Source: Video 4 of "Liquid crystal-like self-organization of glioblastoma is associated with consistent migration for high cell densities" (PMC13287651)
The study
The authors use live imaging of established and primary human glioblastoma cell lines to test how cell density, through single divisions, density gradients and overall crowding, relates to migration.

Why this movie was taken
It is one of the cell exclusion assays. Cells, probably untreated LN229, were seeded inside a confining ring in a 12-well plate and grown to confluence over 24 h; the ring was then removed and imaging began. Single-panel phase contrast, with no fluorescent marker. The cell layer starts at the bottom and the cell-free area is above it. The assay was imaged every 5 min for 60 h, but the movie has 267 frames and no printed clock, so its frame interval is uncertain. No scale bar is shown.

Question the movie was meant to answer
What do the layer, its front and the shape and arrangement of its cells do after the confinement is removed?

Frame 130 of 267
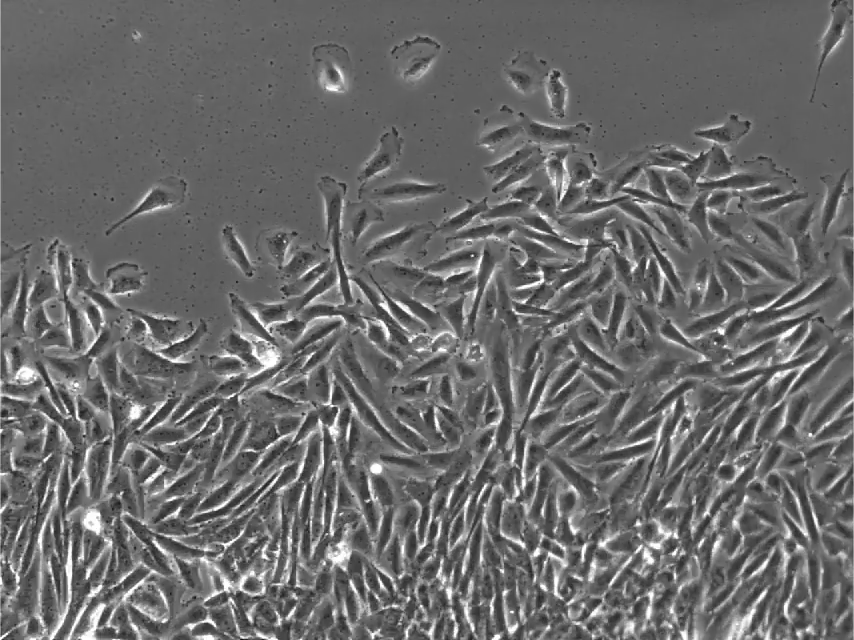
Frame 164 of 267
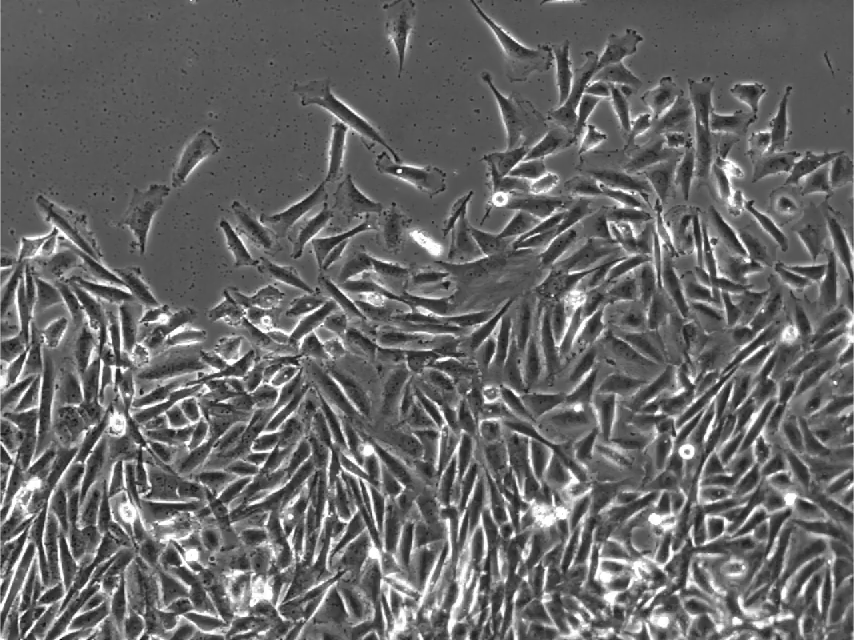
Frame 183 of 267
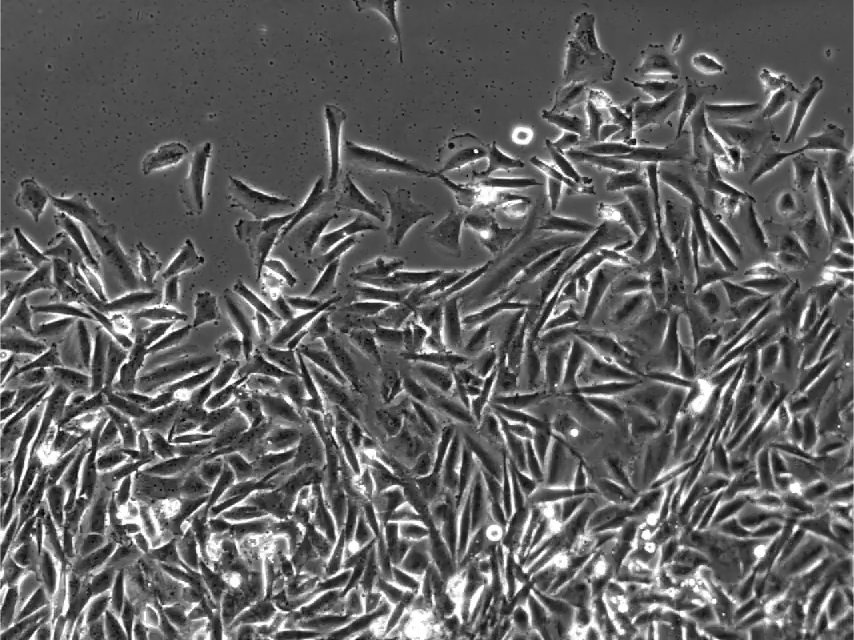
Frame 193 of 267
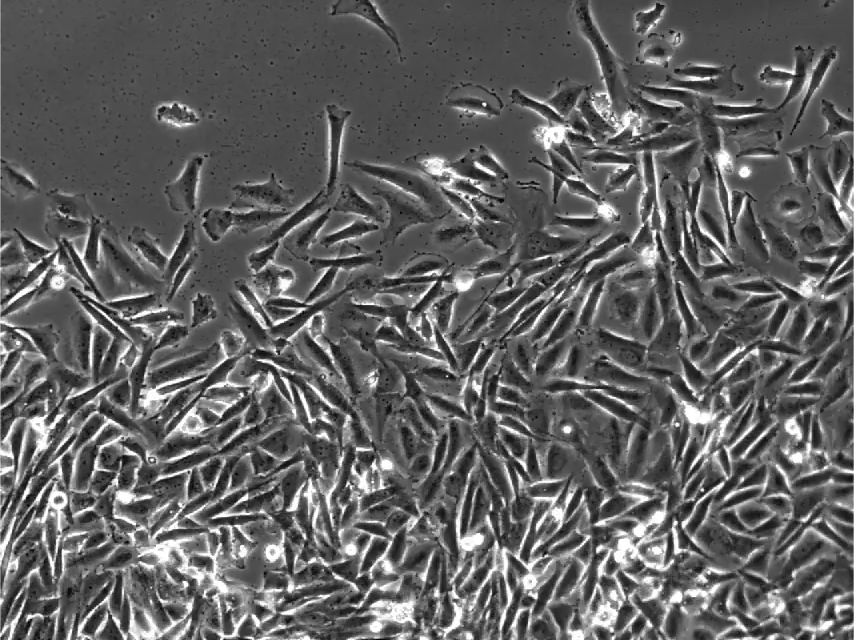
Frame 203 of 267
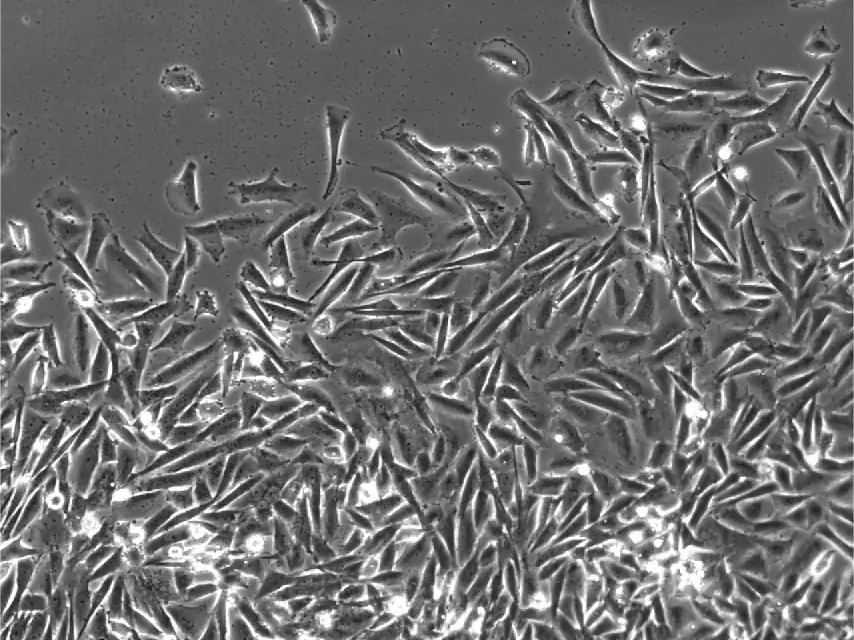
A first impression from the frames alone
An untreated-labelled layer behaves like the growth-arrested arm. One completed division is clear (round for about three frames), whereas several other cells stay spherical for ten frames or more without visible daughters, and the deep layer thins. Mitomycin C crosslinks DNA and is expected to reduce successful division. According to my notes the companion movie listed as mitomycin C packs more tightly and rounds briefly far more often. Swapped files would reverse what this pair says about proliferation and migration. The contrast is observed; the swap is inference, and poor culture conditions could also explain it.

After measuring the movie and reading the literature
Treated and untreated videos appear to be swapped
In one pair of films, the layer listed as untreated stops dividing for a while, stalls and thins out, while the one listed as drug-treated keeps spreading and packing, so the two files or their captions are probably exchanged.

First, what could not be tested: there are no acquisition metadata, no mitotic marker and no second mitomycin movie. The claim concerns 1 pair of movies, one field each, and the swap is an inference.

A dividing layer released into empty space should advance and refill behind its front. A layer that cannot divide can only spread: cells enlarge, the density gradient flattens and the front stalls. The source paper reports this for LN229 with mitomycin C.

The movie at file position 4, untreated by caption order, resembles the blocked layer. Its covered area grows faster at first, bends after about frame 130 and nearly stops (final slope 0.047 per 100 frames). The movie captioned mitomycin C keeps expanding (0.201) and overtakes it near frame 185. Shape and order match the paper's two LN229 curves with names exchanged. The final level does not discriminate: 0.54 lies between the treated mean (0.43) and the untreated mean (0.60), nearer the latter. At the end the first movie has large cells with bare gaps, the second small packed cells; the measured spacing difference points the same way but is small.

Division is the stronger test. The first reader's single division is an undercount: 15 of 24 sampled early rings in the first movie were clear divisions, 14 of them at frames 5-56. Then rounding falls silent: 0 ring detections in frames 61-100 against 650 in the companion, with 51 earlier in the same movie by the same detector; looser thresholds give 14 v 1226 and 38 v 1991. Ring detections include false hits and repeats, so they are not rates. Later samples are weak: divisions were 2 of 24 against 7 of 24 round blobs and 2 of 24 against 4 of 24 rings. After frame 120 rounding returns, with three cells staying round about 6, 9 and 12 frames. Long rounding also occurs in the companion, so it is not diagnostic.

Early completion, a silent interval, then slow rounding and debris is what a crosslinker added near time zero could cause. That cause is untested. A poor untreated well is less likely, because the layer advances during the silence and because it would not explain the companion. Published epithelial work, opened here, shows the same contrast with and without mitomycin.

I put an exchange of files or captions at about 82%. The plotted groups in Fig. 4 follow expectation, so nothing suggests the analysis was affected. Two other exclusion movies fit their listed lines poorly, a lead to wider file disorder. Figs. S6, S7 and S9 could be read only as legends. This is a possible correction to the record, not new biology.

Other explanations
1. Untreated LN229 in a poor well (nutrients, toxicity, light): about 9%. For: late debris and gaps. Against: the layer advances well during the 40 frames without ring detections, and the silence precedes most debris. It also leaves the free expansion and packing of the mitomycin-captioned movie unexplained.

2. Natural contact inhibition: about 2%. LN229 growth slows when crowded, but main goes silent while it is spreading.

3. Wider file scrambling or another cell line: about 10%, partly overlapping with the main explanation. MOESM2, listed U138, gains 0.27 where the U138 mean saturates near 0.68; MOESM3, listed GBM10, gains 0.59 where GBM10 averages about 0.40, and is spindle-shaped unlike MOESM8. Single fields can deviate; a lead only.

4. Detector or imaging artefact: below 2% for the silent window. The contrast holds at 3 of 3 thresholds with a positive control in the same movie.

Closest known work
PMC13287651 (source, opened): nearest. It reports this phenotype as the LN229+Mito group; what is left as new is only that the posted movies carry it under the other label.
PMC5990758 (opened, passages): released MDCK layers; with mitomycin C division falls below a fifth within 3 h and density falls by spreading, while proliferating layers densify and jam. Same contrast; differs in cell type, pulse dosing and reduced extrusion.
PMC9818602 (opened, passages): untreated LN229 and U138 divide enough to raise density up to threefold; fits other5; no mitomycin in the passages returned.
PMC4370869 (abstract in search only): 3T3 feeders that resume dividing after mitomycin; a lead.
One search for swapped-video reports gave nothing relevant.

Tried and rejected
Dark-body cell counts: rejected, they split long cells. Ring totals as division counts: rejected, many are gaps or debris. Long rounding as a mark of main alone: rejected, it also occurs in other5. Supplement images: not available. Two script attempts failed and were rerun. MOESM1 was not opened (five-movie limit), so the wider file order stays unsolved.

